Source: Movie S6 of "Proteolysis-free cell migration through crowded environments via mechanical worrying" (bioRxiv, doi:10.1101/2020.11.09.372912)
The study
The authors image rounded, blebbing melanoma cells, mainly in soft, dense collagen, and use inhibitors and light-controlled proteins to study how signalling, adhesion, actin and blebs (rounded bulges of the cell surface) are related.

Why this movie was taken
It is a test of switching on PI3K signalling locally with light. An MV3 human melanoma cell expresses the photoactivatable pair mCherry-CRY2-iSH2 and CIBN-CAAX; blue light (488 nm) recruits the CRY2 part to the membrane to activate PI3K. The grey signal should be GFP-AktPH, a biosensor for PI3K products. A green circle marks where and when light was applied. The methods say cells in these experiments received PI3K inhibitor IV (200 µM) just before photoactivation. Single panel, one confocal optical section; the printed clock runs from 00:00 to 25:00 (min:s), about 4 s per distinct frame if evenly spaced. No scale is given, and the substrate is not stated for this movie.

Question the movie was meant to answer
Does local PI3K photoactivation affect blebs or the biosensor signal, and if so where and when?

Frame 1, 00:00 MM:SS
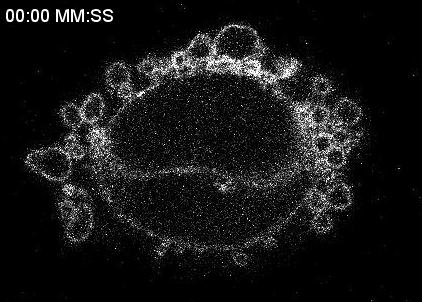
This rounded MV3 melanoma cell is blebbing over much of its surface. In a bleb, cytoplasmic pressure pushes out membrane that has come loose from, or lies over a break in, the actomyosin cortex; typically a new cortex then assembles beneath it and myosin pulls it back. Hollow-looking blebs crowd the upper surface and both flanks, while the lower edge carries only a few small ones, so blebbing is already uneven. One frame cannot tell which blebs are growing or retracting.

GFP-AktPH binds PIP3 and PI(3,4)P2, the lipid products of PI3K. It outlines many blebs and is strongest along the upper cortex, which may mean more PI3K product there, although stacked, folded membrane or thicker cytoplasm would also brighten it. A thin band of signal divides the dim interior in two. One frame cannot tell whether these compartments are nuclei or cytoplasm; either could hold biosensor that is not bound to membrane.

No light circle is present yet, so this is the baseline. Light will make CRY2 bind CIBN at the membrane, bringing iSH2 and, with it, the cell's own p110 catalytic subunit to its lipid substrate. PI3K inhibitor was reportedly added just beforehand, presumably to lower background activity. The test is whether biosensor or blebs then increase at the lit site, and in what order.

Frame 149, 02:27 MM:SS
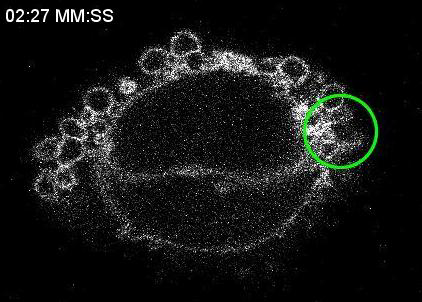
Before the light came on at 02:00, the cell was already renewing its blebs rapidly: individual blebs appeared and vanished between views about 25 s apart, so a single local loss could be ordinary turnover. The lower edge also lost most of its few blebs in this period, before any stimulation, so light did not cause that.

Once lit, the flank does not stop blebbing. Its outlines blur in the first lit frame, but small rings are present again inside the circle by 02:09–02:15, then become less distinct by 02:27 while GFP-AktPH gathers in bright streaks at their base. That basal brightening is suggestive but began before the light: the base gained about 10% between 01:30 and 01:57 and a further 15% or so by 02:27, much of which could be membrane folding as blebs retract. The opposite flank and upper surface keep blebbing, and the small blebs just below the circle have sunk.

If light were drawing much biosensor to the membrane, the unbound signal in the dim interior should fall; by 02:27 it has hardly done so. With less than half a minute of light, neither a lasting bleb response nor the order of the two changes can be settled.

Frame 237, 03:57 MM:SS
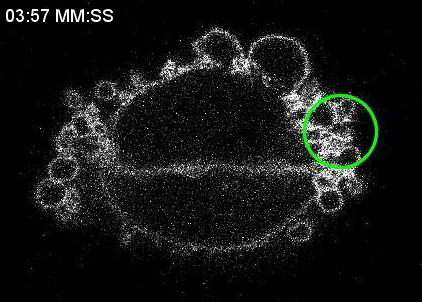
Biosensor is now leaving the cell interior, the first sign that light has raised PI3K product. GFP-AktPH in both dim compartments falls by about 17% between light-on and 03:57, as expected if unbound biosensor is drawn to newly made lipid at the membrane. The upper compartment was already drifting down slightly before light, but both now fall faster.

Blebbing continues at the lit flank: ring-shaped blebs remain inside the circle through 03:57, densely packed. The lit side was already about 1.2 times as bright as the opposite side before light and still was at 03:00; the ratio reaches roughly 1.4–1.6 around 03:57. Wide blebs also become commoner among the lit outlines, without a clear rise in their number. Abutting membranes still add signal.

Just below the circle, blebs present at baseline but sunk by 02:27 return with bright walls from about 03:12, and another stands farther along the lower edge by 03:48. Spread of PIP3 along the membrane could promote this, but ordinary re-blebbing could too.

Above the circle, one very large bleb inflates in about six seconds, from 03:51 to 03:57. Its thin, faint rim suits freshly detached membrane filled by pressure. Blebs still turn over on the unlit flank, so a single large bleb cannot be credited to light.

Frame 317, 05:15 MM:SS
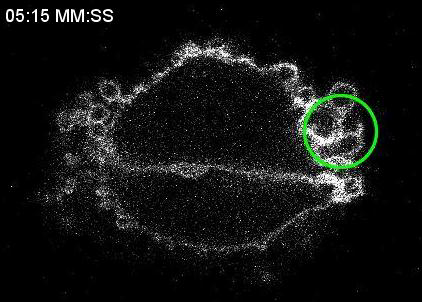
The lit flank now looks like the cell's most persistent blebbing site. Rounded blebs, some apparently budding from or overlapping others, keep rearranging inside the circle, with bright GFP-AktPH walls and junctions throughout. The dim interior has lost about a quarter of its signal since light-on, in both compartments, which supports sustained PI3K output drawing biosensor to membrane; crowded membrane alone would not empty the interior. Just below the circle, blebs also come and go, including a large one around 04:48 that has shrunk by 05:15.

The large bleb above the circle completes an ordinary cycle: it sinks to a low dome by 04:24 and is only a rounded shoulder by 04:48. Its rim brightens as it shrinks, as expected if a rebuilt, contracting cortex gathers the membrane into folds, so brightness there need not mean more PIP3. A smaller bleb rises on this shoulder by 04:54 and is shrinking by 05:12.

Elsewhere, the upper surface has mostly small bumps, and the opposite flank's blebs become fainter and less distinct. Blebbing may be shifting toward the light, but blebs there could simply have left the optical section. The lower contour beside the lit flank also flattens inward, so the cell body is changing shape.

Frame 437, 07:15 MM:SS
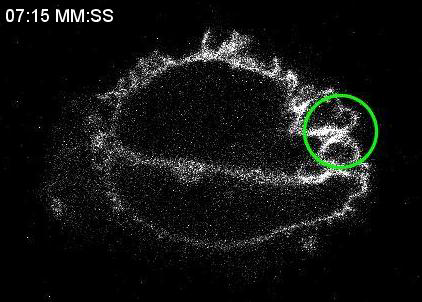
The lit flank keeps making and remodelling blebs, while rounded outlines on the opposite flank give way to a faint haze after about 06:00. The lit blebs are fewer-chambered but wider: two large lobes fill much of the circle by 07:00–07:15. GFP-AktPH stays strong in their walls and basal folds and spreads into the adjoining end of the internal band, while the interior holds about 30% below its pre-light level. Membrane gain and interior loss together fit continued local PI3K output better than bleaching.

Large blebs are not confined to the light. One on the upper surface at 05:36 is a low dome by 05:57, and another on the shoulder nearer the circle, large by 06:09, has mostly sunk by 06:36, as expected for cortical retraction. Below the circle, one large bleb stands at 05:42 and shrinks by 06:00; the next, prominent at 06:15, merges into a broad bulge of the cell edge that persists, partly reversing the earlier inward flattening.

The shoulder bleb and this bulge open into the dim interior without a visible boundary, so the compartments are more likely cytoplasm than nuclei, and the band between them a membrane fold or a contact between two cells. Thin upper projections are probably folds left by retracting blebs.

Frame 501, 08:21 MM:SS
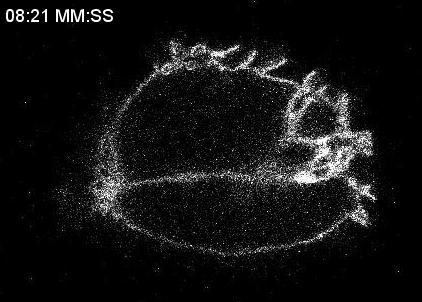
Blebs are still clustered on the stimulated flank when the light circle disappears, between 08:18 and 08:21. GFP-AktPH stays bright there and at the adjoining end of the internal band, and the interior remains about a third below its pre-light level, so PI3K product has not collapsed. In HEK293 cells the same kind of CRY2-iSH2 module takes about five minutes to half-return to the cytoplasm in the dark (PMC3737352), so an immediate loss is not expected; imaging GFP with 488 nm light might also keep some pairs engaged.

During illumination, a thick-walled bleb low in the circle persists for about a minute, only slowly changing shape. An unlit upper-surface bleb appears by 07:27, enlarges with a neighbour by 07:36, and is nearly flush by 08:00. The lit bleb may therefore be longer-lived, though one pair proves little. Thin upright projections also line the upper surface before light-off.

At 08:21 the whole outline is abruptly rounder and sharper, the opposite haze has shrunk and the lower indentation has gone, all within one 3 s step. A refocus or recording break is the likely reason, so I would not credit it to light-off. The interior signal does not jump with it, so that readout is not simply set by focus.

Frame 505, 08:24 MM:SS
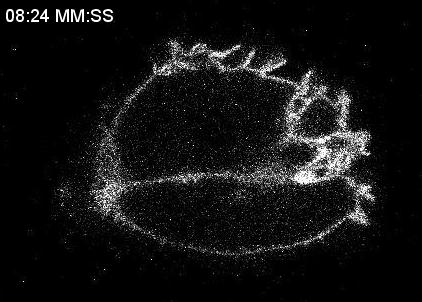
A few seconds after the light circle disappeared, the cell has changed little. GFP-AktPH remains strong in the folds and bleb walls of the stimulated flank and in the bright patch at their base, so PI3K product has not visibly fallen. Three seconds is too short to test whether it depends on light, because CRY2–CIBN pairs probably remain largely engaged and the lipids must still be broken down by phosphatases.

The large rounded bleb-like compartment on this flank keeps its shape, while the small rings below it blur into a denser mesh. That could be blebs crumpling as their cortex contracts, but it is close to frame-to-frame noise. The folds on the unlit upper surface also stay in place, with only slight changes around them.

The rounder, sharper outline persists, so it was not a single-frame glitch, though a lasting focus change could still explain it.

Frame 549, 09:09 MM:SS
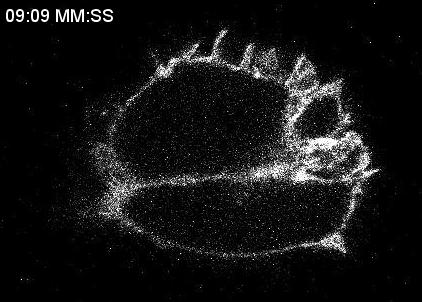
The formerly lit flank still holds the densest, brightest blebs almost a minute after light-off, and the interior is at its dimmest so far, roughly 35% below its pre-light level. Biosensor has therefore not yet returned from the membrane, so PI3K product has probably not fallen much, which suits slow CRY2–CIBN separation; a light-independent bleb cluster would not by itself keep the interior depleted. The large rounded compartment persists, changing only in outline. Below it, the crumpled mesh swells into a rounded, GFP-AktPH-rich bleb between 08:54 and 09:09; the bright wall between them may be two membranes pressed together. On the shoulder above, a faint bleb rises by 09:00 and is pointed by 09:09.

Rounded blebs remain scarce on the unlit upper surface. Its thin projections straighten and stand for tens of seconds, so calling them collapsed-bleb folds now seems less secure: they could be filopodia-like extensions or bleb walls cut edge-on. Below the stimulated flank, the small folds give way to a smoother edge with one pointed tag.

At 08:39 the internal band buckles and the outline turns angular, then both recover by 08:45, more like a shift in focal plane than contraction.

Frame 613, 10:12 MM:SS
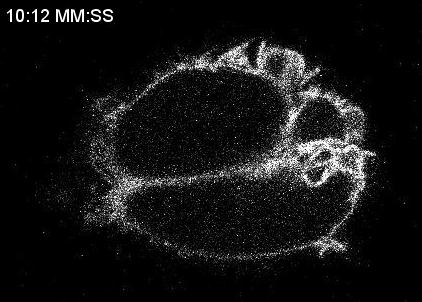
About two minutes after light-off, the formerly lit flank still holds the brightest GFP-AktPH, but its bleb cluster is contracting. The large bleb that swelled by 09:09 stays rounded at 09:18, then crumples from about 09:30 into a tighter mesh of small, thick-walled rings, as expected if a rebuilt cortex pulls membrane inward. Gathered membrane would also keep the biosensor bright, so brightness there is a poor measure of PI3K product. The still-depleted interior is better evidence that little biosensor has yet come off the membrane. The big compartment above persists, so it no longer behaves like an ordinary bleb.

Blebbing on the unlit upper surface is active again: blebs inflate among the thin projections by 09:18 and sink by 09:39, and an oval bleb rises on the shoulder from 09:39 and broadens by 10:12. Some projections border these blebs, favouring edge-on bleb walls over filopodia.

One small ring now lies inside the lower compartment's outline, probably membrane pressed into a fold or a contact between two cells, which makes the internal band less likely to be cytoplasm between nuclei.

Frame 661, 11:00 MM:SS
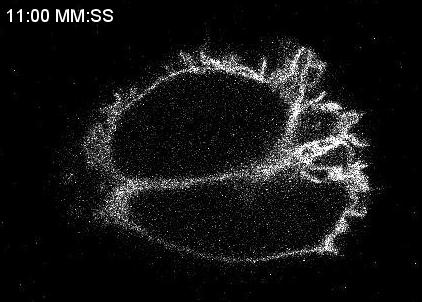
Nearly three minutes after light-off, the formerly lit flank is shifting from rounded blebs toward folded, spiky membrane. Its mesh of small rings, including the one pressed into the lower compartment, holds until about 10:27, then flattens into thick bands by 10:36. This fits cortical contraction gathering bleb membrane. A hollow space opens between the bands by 11:00, possibly a new bleb.

The large compartment above grows short spikes from about 10:36, then narrows and fills with signal by 11:00. It may therefore be a slowly retracting bleb after all, although drifting out of the optical section would look similar.

GFP-AktPH remains brightest here, and crumpled membrane still confounds that. The interior has stopped dimming and begins a slight rise, so biosensor may just be starting to leave the membrane. Activity also extends below: tiny blebs line the previously smooth lower flank by 10:27 and become a jagged edge. The unlit shoulder's oval bleb crumples by 10:27 and refolds into a tall peak by 11:00, so crumpling is not specific to the stimulated site.

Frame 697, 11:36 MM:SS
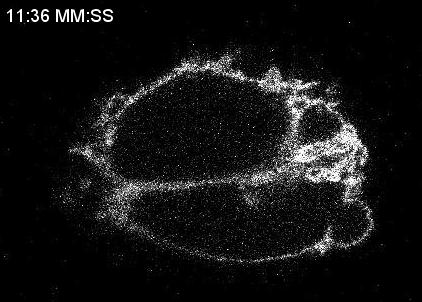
The cell is redistributing its blebbing just below the formerly lit flank, more than three minutes after light-off. The jagged lower flank is still crumpled at 11:18, but a bleb emerges there by 11:24, is large and round by 11:30 and has begun to flatten by 11:36. Its thin, faint rim suits membrane freshly peeled from the cortex, with no sign that GFP-AktPH enrichment precedes it. Its interior opens into the lower compartment through a gap in the base, supporting cytoplasm rather than nucleus there.

At the stimulated site, the hollow between the thick bands closes into a dense, bright mass by 11:36, again confounding PI3K product with packed membrane. The compartment above clears and rounds up by 11:18, so my suggestion that it was retracting looks wrong; it partly reinflates.

The unlit shoulder's peak collapses while a small neighbouring bleb swells by 11:12 and shrinks to a bright knob by 11:36. Faint blebs and a pointed fold also appear on the opposite flank, so activity remains widespread.

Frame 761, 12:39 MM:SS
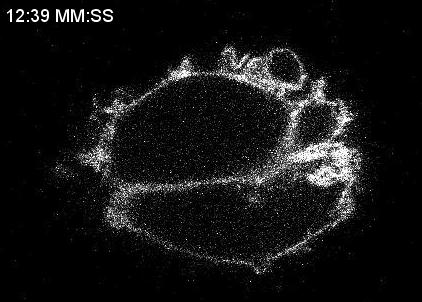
Blebbing now cycles on both formerly lit and unlit surfaces, more than four minutes after light-off. The large lower-flank bleb is gone by 11:48, leaving a thick, jagged wall that thins again by 12:18. This transient brightening fits membrane gathering as the cortex contracts and then smoothing out, though a brief PI3K pulse is possible. A smaller bleb there at 12:30 is lost by 12:39, while a bump on the lower edge shrinks to a pointed tag.

At the stimulated site, the dense mass opens into spikes and a hollow lobe by 12:09, then closes again by 12:39. GFP-AktPH stays strongest in the inner band even while the lobe is open, so crumpling alone explains that band less well; retained PI3K product or tightly apposed membranes remain possible. The compartment above grows and loses spikes but stays hollow.

On the unlit shoulder, a faint bleb at 12:09 becomes a filled mound by 12:18, then a thin-rimmed bleb inflates by 12:39. Vigorous blebbing is therefore not exclusive to the lit site.

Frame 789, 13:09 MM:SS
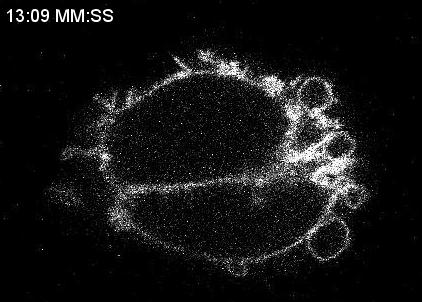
Blebbing surges on and beside the formerly lit flank, almost five minutes after light-off. A thin-rimmed bleb appears beside the dense mass by 12:45 and shrinks into it by 13:00. New blebs have by then formed just above and below, and another on the lower flank grows from a faint ring at 13:03 to a large circle by 13:09. This succession could reflect cytoplasm moving into the next weak cortical patch as neighbours retract, or simply independent blebs.

GFP-AktPH stays brightest in the basal bands, while the outer rims of large new blebs are thin, even at the stimulated site. Strong biosensor signal is therefore not needed around a bleb as it expands, although the base may still retain PI3K product. The unlit shoulder bleb shows the confound again, shrinking from 12:48 to a bright knob by 13:00.

The persistent compartment narrows and partly fills by 13:09, as a thick projection above it opens into a rounded bleb; local contraction might be driving fluid there, but no connection is visible.

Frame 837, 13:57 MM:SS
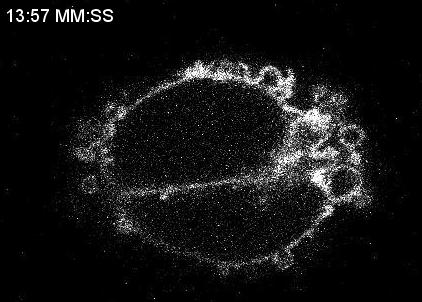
More than five minutes after light-off, biosensor is returning to the cell interior: its signal has recovered roughly 40% of what it lost. This suits CRY2–CIBN pairs separating and phosphatases removing the lipids.

Blebs on the formerly lit flank and the unlit upper surface cycle at similar speeds. The large lower-flank bleb collapses between 13:15 and 13:24. By 13:21 an unlit upper-surface bleb and a larger one near the stimulated site have inflated; the first is a mound by 13:39 and the second has largely shrunk by 13:48. This weakens my suggestion that lit-site blebs last longer.

As the stimulated-side bleb contracts, its wall thickens and becomes continuous with the persistent compartment's outer wall. The two may therefore have shared cytoplasm, a connection I could not see before. The compartment then blurs and partly fills by 13:57.

GFP-AktPH stays concentrated in the basal patch, where a new bleb swells from 13:48. This could mean retained PI3K product or folded membrane supplying the bleb. The adjoining inner band looks looser and dimmer by 13:57, which could reflect PI3K-product decay, but unfolding or defocus would look the same.

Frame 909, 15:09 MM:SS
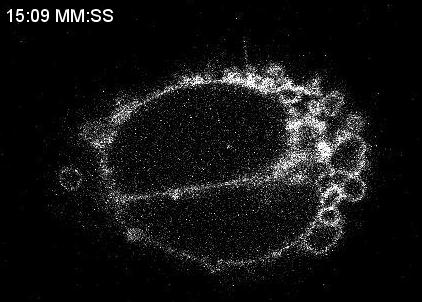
Nearly seven minutes after light-off, the cell is blebbing vigorously along the whole formerly lit side, from the upper shoulder to the lower flank. The bleb at the basal patch enlarges by 14:09 and crumples into bright small rings by 14:21. By then, separate blebs have inflated on the lower flank and shoulder; both shrink by 14:33 and are bright stubs or folds by 14:45. By 15:09 new blebs line the stimulated side and the flank below. Cortical weak points therefore keep reforming in this region, though nothing shows that residual PI3K activity drives them.

GFP-AktPH again brightens as blebs collapse. The inner band sharpens and brightens by 14:45–14:57 before turning diffuse again, so its own swings are probably refolding or focus. The interior is the steadier guide: by about 14:36, some six minutes after light-off, it has regained half of its lost signal, so PI3K product is probably declining even while this flank stays bright. The persistent compartment likewise reopens by 14:45, then narrows.

A lone ring beside the opposite flank from about 15:03 is probably a bleb attached outside this optical section, supporting the view that blebs there are partly missed.

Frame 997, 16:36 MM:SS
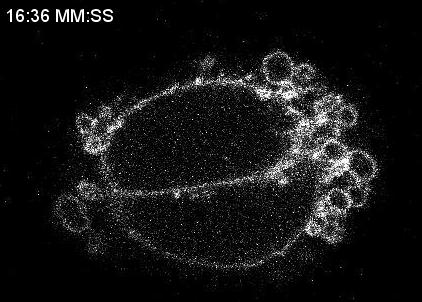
More than eight minutes after light-off, blebbing becomes conspicuous again on the flank opposite the stimulated site. The lone ring enlarges by 15:24 and is joined by others. By 16:06 two large, thin-walled blebs abut the cell edge, supporting an attachment outside this section. The upper ones shrink into a compact, bright cluster by 16:36, while a large faint bleb remains below. This return could mean that a light-induced bias toward the stimulated side is fading as CRY2–CIBN pairs separate, in step with the interior, which has regained about 70% of its lost biosensor. A focus shift could also reveal blebs already there, but would not account for the interior.

The formerly lit flank still has the densest blebs and strongest GFP-AktPH, and they turn over quickly: the nearby shoulder bleb goes from wide ring at 15:24 to bright knob at 15:51, and another rises by 16:36. Brightening during shrinkage on both flanks again points to gathered membrane, so the local signal alone cannot show residual PI3K product. The "persistent" compartment is no longer distinguishable among small blebs, so it was long-lived rather than permanent.

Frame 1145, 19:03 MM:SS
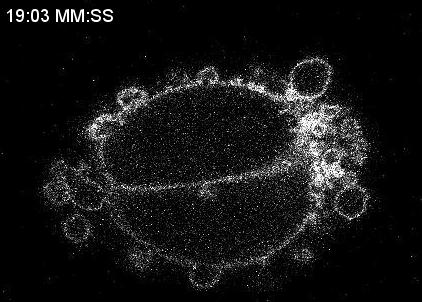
Nearly eleven minutes after light-off, blebbing has spread around almost the whole cell. The flank opposite the stimulated site now carries blebs in every view, and its upper part cycles repeatedly: large thin-walled blebs at 17:00–17:51 give way to small bright rings by 18:15, large ones return by 18:39, and thick-walled remnants remain at 19:03. The lower edge, long nearly bare, gains a small bleb by 17:24 and more afterward. Because the main outline and internal band stay sharp and similarly sized, a focus shift explains this spread less well than I suggested. Loss of a light-induced bias fits better: interior GFP-AktPH is now close to its pre-light level, so most biosensor drawn to membrane has returned. That also argues against 488 nm imaging switching on PI3K everywhere, which should deplete the interior. Spontaneous variation is still possible.

The formerly lit flank remains the densest and brightest in GFP-AktPH, but its wide blebs have become rarer, while those opposite are again often wide. Its blebs thin out around 17:51, then pack again by 18:39, so the site persists while individual blebs do not. At 19:03, large thin-rimmed blebs border its bright mass, so crowded membrane still prevents a clear reading of local PI3K product.

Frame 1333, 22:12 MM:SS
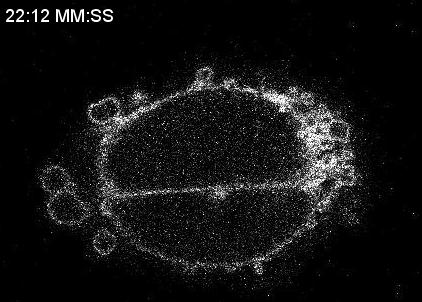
Nearly fourteen minutes after light-off, the cell is reusing the same bleb sites. On the shoulder above the formerly lit flank, the large bleb collapses to a bright knob by 19:36, and the same spot bears blebs at 20:06–20:39 and again at 21:42, before flattening to a thick streak by 22:12. A locally weak or strongly contractile cortex, or leftover folded membrane, could prime such re-blebbing. GFP-AktPH stays bright at this base even beneath an inflated bleb, so a strong basal patch is not unique to the lit region.

The stimulated flank remains a dense mesh of small blebs and stays bright, although interior biosensor is now slightly above its pre-light level, so that brightness probably owes more to packed membrane than to retained PI3K product. At 21:15 the mesh briefly dims and shrinks, then returns within seconds, as a focal-plane shift would cause; its brightness therefore depends on the section. The opposite flank keeps cycling large, faint blebs, but the lower edge is nearly bare again by 22:12, so I overstated the spread around the cell as a lasting change.

The internal band straightens by 21:09 and keeps one small knob throughout; a stable contact between two cells would explain this, though it is unproven.

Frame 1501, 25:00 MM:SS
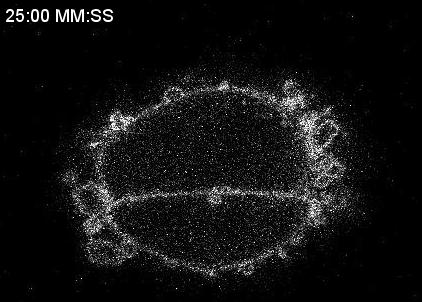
The formerly lit flank finally loses much of its crowded bleb mesh, nearly seventeen minutes after light-off. It stays dense through about 23:09, then loosens; by 24:33 a large open bleb stands out, and by 25:00 it has shrunk beside a thinner basal band. GFP-AktPH there is now closer to the level on the opposite flank. CRY2–CIBN separation and lipid breakdown could explain this, but less stacked membrane would also lower the signal, and a focus change may contribute. Bleaching is an unlikely main cause, because the interior keeps brightening and ends about 13% above its pre-light level.

Blebbing itself continues. On the opposite flank, large thin-walled blebs at 24:33 contract into a thick-walled cluster by 25:00, and an upper bleb collapses to a bright knob. Small blebs also return along the lower edge, so its bareness at 22:12 was temporary.

Overall, light was accompanied by a reversible shift of biosensor from the interior and by a bleb and biosensor focus at the lit site, where blebs became wider rather than more numerous. That site already had blebs before light. The movie therefore supports a PI3K effect without proving its cause or establishing whether biosensor enrichment came first.

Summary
A bleb forms when cytoplasmic pressure pushes out membrane that has detached from the actomyosin cortex, or that lies over a break in it; a rebuilt cortex then contracts and pulls the bleb back. In this MV3 cell, blebs cycled within tens of seconds throughout. At 00:00 they covered both flanks and the upper surface. Light was on from 02:00 to 08:18. GFP-AktPH in the dim interior fell by about a third during light, half of that by about 03:36. It stayed low until about 10:00, regained half by 14:36 and was back to baseline by about 19:40. Meanwhile the lit flank kept a dense, bright bleb cluster, while opposite-flank blebs became indistinct after about 06:00 and returned from 15:03–16:06. The lit mesh loosened only after about 23:09. Bleb walls repeatedly brightened as they shrank, as expected if contraction gathers membrane, so local brightness does not measure PI3K product alone.

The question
Largely yes for the biosensor: the reversible interior loss fits GFP-AktPH moving to membrane as PI3K is switched on, and its return about six minutes after light-off resembles the five-minute dark recovery of a similar module (PMC3737352). The interior did not change at abrupt focal jumps (08:21, 21:15) and ended above its starting level, so neither focus nor bleaching explains it. The lit side was 1.2 times as bright as the opposite side before light, nearly 5 times by 08:00 and 2–3 times by the end. Blebs at the lit site became wider, not clearly more numerous: wide ones (at least 1.5 times the pre-light median) rose from about 11% of outlines to 21–34% during light, and were 9% after 21:00. However, large blebs also arose on unlit surfaces. Biosensor and blebs both began changing within the first two minutes, so their order is unresolved. One cell without a light-only or recruitment-dead control cannot establish causation.

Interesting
1. The opposite flank lost distinct blebs during illumination and regained them, again wide, minutes after it. Blebbing sites may compete for biosensor, PI3K, pressure or membrane; in neurons, activating one growth cone lowered AktPH and size in the others (PMC3737352). Confidence is moderate, because blebs can leave the section. Volumetric imaging while alternating the lit side would test this.

2. Thin spikes and folds appeared on the upper surface during illumination, clearly by 07:15–08:15, and on the lit flank by 11:00; rounded blebs predominated again by 15:09. PI3K product may have shifted the cell toward actin-supported protrusion, or blebs may have retracted less completely. Confidence is moderate in the shape change and low in the cause. Imaging F-actin, myosin and a plain membrane marker, with and without Arp2/3 inhibition, would separate these.

3. A GFP-AktPH-positive band divided the interior throughout, and bleb interiors opened into the dim compartments beside it, so these are probably cytoplasm. The "cell" may be two adhering or recently divided cells, or one cell with a deep fold. Both compartments lost and regained biosensor nearly together, which is simplest if they are connected, but the lit site sits near the band's end and could have reached both. Confidence is low to moderate. DNA and membrane labels in three dimensions, or bleaching cytosolic dye in one compartment, would test it.

